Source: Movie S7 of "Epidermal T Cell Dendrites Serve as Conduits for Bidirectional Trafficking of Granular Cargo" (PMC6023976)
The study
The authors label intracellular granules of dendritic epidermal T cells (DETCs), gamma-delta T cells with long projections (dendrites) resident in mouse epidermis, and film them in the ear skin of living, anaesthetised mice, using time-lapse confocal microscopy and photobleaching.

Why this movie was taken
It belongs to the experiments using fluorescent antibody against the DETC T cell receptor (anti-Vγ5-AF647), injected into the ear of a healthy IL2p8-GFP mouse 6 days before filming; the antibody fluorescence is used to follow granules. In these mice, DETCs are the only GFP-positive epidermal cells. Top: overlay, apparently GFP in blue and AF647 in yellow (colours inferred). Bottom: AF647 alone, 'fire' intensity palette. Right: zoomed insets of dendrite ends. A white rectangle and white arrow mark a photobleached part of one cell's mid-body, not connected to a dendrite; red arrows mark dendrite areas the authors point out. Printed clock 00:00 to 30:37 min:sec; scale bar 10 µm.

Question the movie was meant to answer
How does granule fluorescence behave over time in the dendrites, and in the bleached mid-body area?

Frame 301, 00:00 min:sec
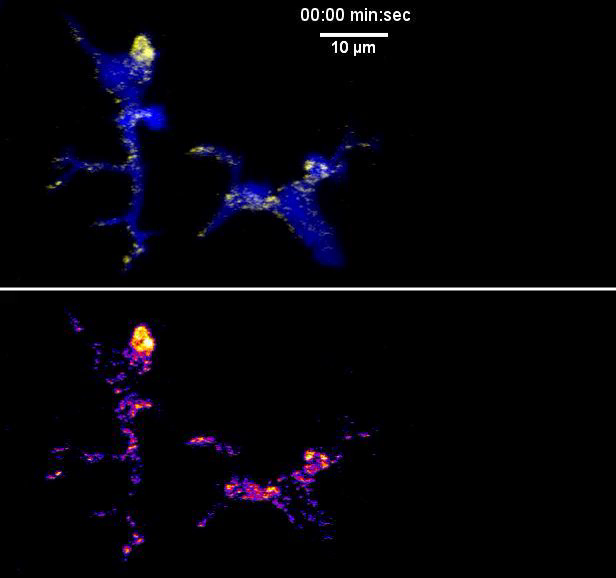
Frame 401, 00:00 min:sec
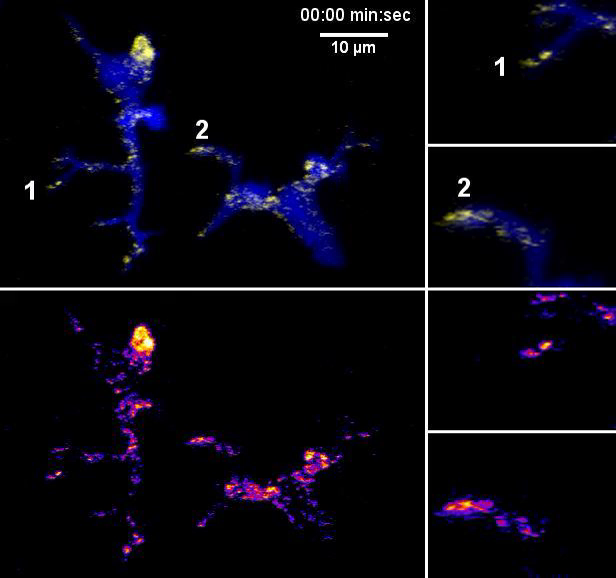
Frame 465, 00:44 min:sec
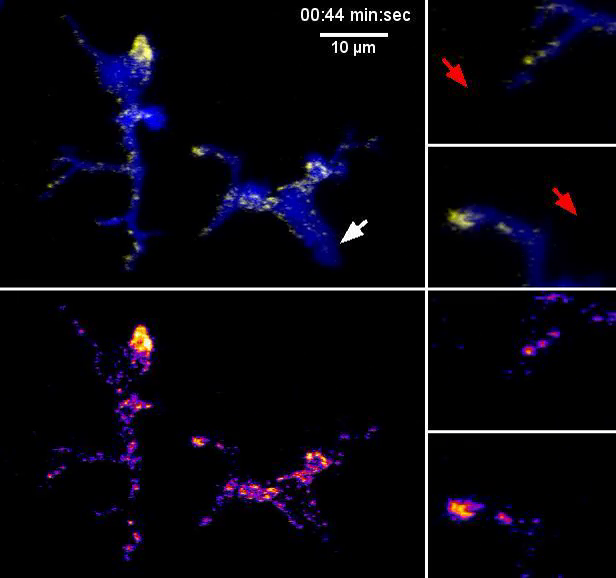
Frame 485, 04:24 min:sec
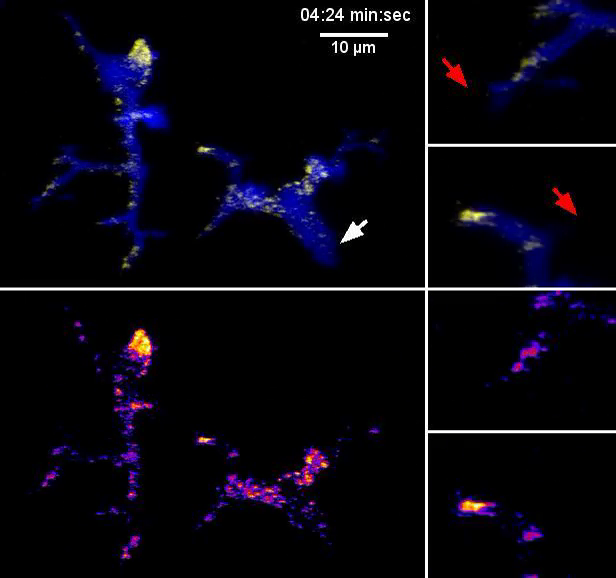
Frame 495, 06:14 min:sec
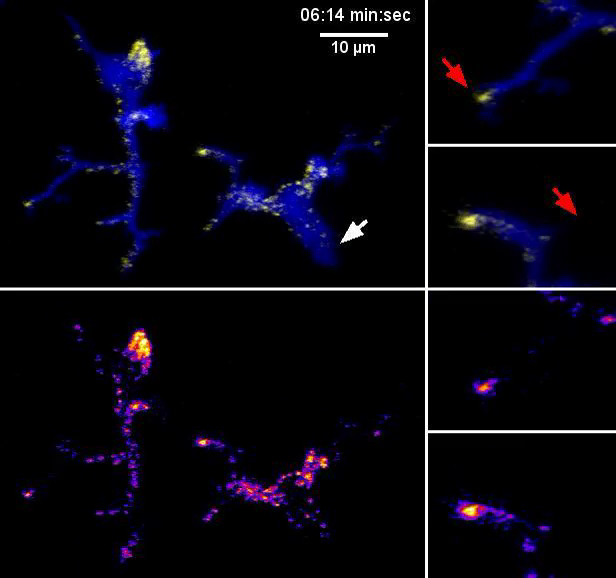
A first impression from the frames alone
The bleached dead-end lobe shows no recovery while dendrites of the same cell reshuffle label. Seen: the lobe stays GFP-filled but holds only sparse puncta, and its AF647 density stays near 15 to 17% of the unbleached body's to 30:37, per the notes. The bright body lies directly next to it and dendrite 2 redistributes label within minutes. Inference: granule exchange is compartmentalised inside one small cell, because granules there are anchored or because the lobe is off the microtubule routes. Companion movies of bleached mid-bodies showed some recovery, so this may be specific to this kind of lobe. Bleached but moving granules would be invisible within the lobe.

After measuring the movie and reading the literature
Bleached T-cell lobe gains no new granules
In one skin-resident T cell, a blunt end packed with labelled granules stayed dark for 30 minutes after its label was bleached, while new branches of this cell and its neighbour filled with granules within minutes; why it stayed dark was not tested.

What limits this report comes first: one lobe in one cell was bleached, and the tests that would give a cause (photoconversion, sham bleach, labelled nucleus and microtubules) are absent. My substitute test, whether a similar unbleached cap is static, did not hold up.

The second cell has a blunt end without a dendrite. Before bleaching, this end carried the densest granule cluster along the cell's axis. Afterwards it stays filled with GFP but dark for antibody label. Box density relative to the rest of the cell was 8.4% in the first three minutes and 6.7% in the last nine. Against pre-bleach signal, corrected with the neighbour cell, it went from 4.1% to 1.4%, and the distal cap from 0.65% to 0.08%. The partly dimmed neck did not recover either. In the same frames a new branch of this cell, and a dendrite of its neighbour, filled from almost nothing, so the measurement sees delivery where it happens. GFP in the lobe was constant. The observation is real, though the reader's 15-17% is too high.

Two readings are about equally likely. In the first, the cluster is poorly connected to the trafficking pool. A label-poor zone lay between body and cap before bleaching, with GFP somewhat brighter than in the body; I infer the nucleus. No bright stream crosses it. The first cell's unbleached cap keeps its share of label, and a first analysis made its pattern look the most persistent of seven regions. A stricter control removed that: its excess correlation falls to 0.06 by 23 min, and another region keeps more.

In the second, this is ordinary slow mid-body exchange. The paper reports about 8% recovery at 10 min and a half-time near 80 min, and its scatter makes one cell at zero unremarkable at 10 min. Nothing at 30 min is more unusual, but one cell cannot settle it. Bleached mid-bodies rose in 3 of 3 S8 cells, and S9 and S5 gained label, with contaminated or noisy baselines. No opened movie repeats a dendrite-free lobe. Local damage from the bleach is not excluded.

The authors chose the region knowingly: the legend stresses that it is not connected to a dendrite, but they do not state or plot the outcome. Relatively immobile perinuclear vesicle clouds are known (PMC4930482). What remains is a believable single-cell case of a known kind.

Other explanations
1. Ordinary slow mid-body recovery, seen in one low cell with no dendrite feeding the bleached area (about 40%, equal to the leading reading). FOR: the paper's mid-body mean is about 8% at 10 min with extrapolated half-time about 80 min; its SEM with n=15 implies an SD of several percent, so zero at 10 min in one cell lies about 1-1.5 SD from the mean. AGAINST: nothing by 30 min, when that half-time predicts roughly 20% (inference); S8 and S9 bleached areas gained label.

2. The bleaching dose stopped local transport (about 13%). FOR: no sham bleach; lobe area shrank 16%. AGAINST: GFP unchanged; other bleached areas recover. Not excluded, and the unbleached cap no longer helps to exclude it.

3. Display threshold, fading or focus hides recovery (about 7%). FOR: background clipped to zero; signal halves. AGAINST: neck puncta visible to the end; 8% of the cap would be thousands of units even after fading, against 0-222 in all samples from about the fifth on; GFP keeps the lobe in view.

4. Exchange among already bleached granules inside the lobe: compatible with all the above and not testable here.

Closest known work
Nearest: PMC6023976 (opened, source): slow DETC mid-body FRAP and confined granule clusters at dendrite ends. What is left as new is only the stated outcome for one dendrite-free lobe: no recovery in 30 min.

PMC4930482 (opened by passages): a 'relatively immobile perinuclear vesicle cloud' and a dynamic periphery, with RNF26 retaining vesicles. Same: two mobility classes in one cell. Differs: MelJuSo/HeLa lines, displacement tracking; no FRAP in the passages returned.

PMC13503823 (opened by passages): endo-lysosomes gather at the uropod of migrating naive CD8 T cells; labelled CCL19 vesicles keep position up to 5 min. Same: polarised vesicle cluster in T cells. Differs: migrating, in vitro; no bleach test in the passages returned.

PMC12864862 (not opened, abstract only): perinuclear lysosomes less mobile than peripheral.

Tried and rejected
The claim that the unbleached cap is the most static region was withdrawn after a stricter shape control. Left-dendrite window rejected: the dendrite retracted. First S8/S6 measurement had a script error, then baselines inflated by drawn outlines; with outlines masked S8 gives direction only and S6 is unusable (one bleached box read over 100%). First S5/S9 samples contained the white bleach label and were ignored. Box area in frame 201 is invalid for the same reason. Raw lag correlation was dominated by region shape. Searches for bleach-induced transport arrest and vesicle-cluster FRAP found no direct match.

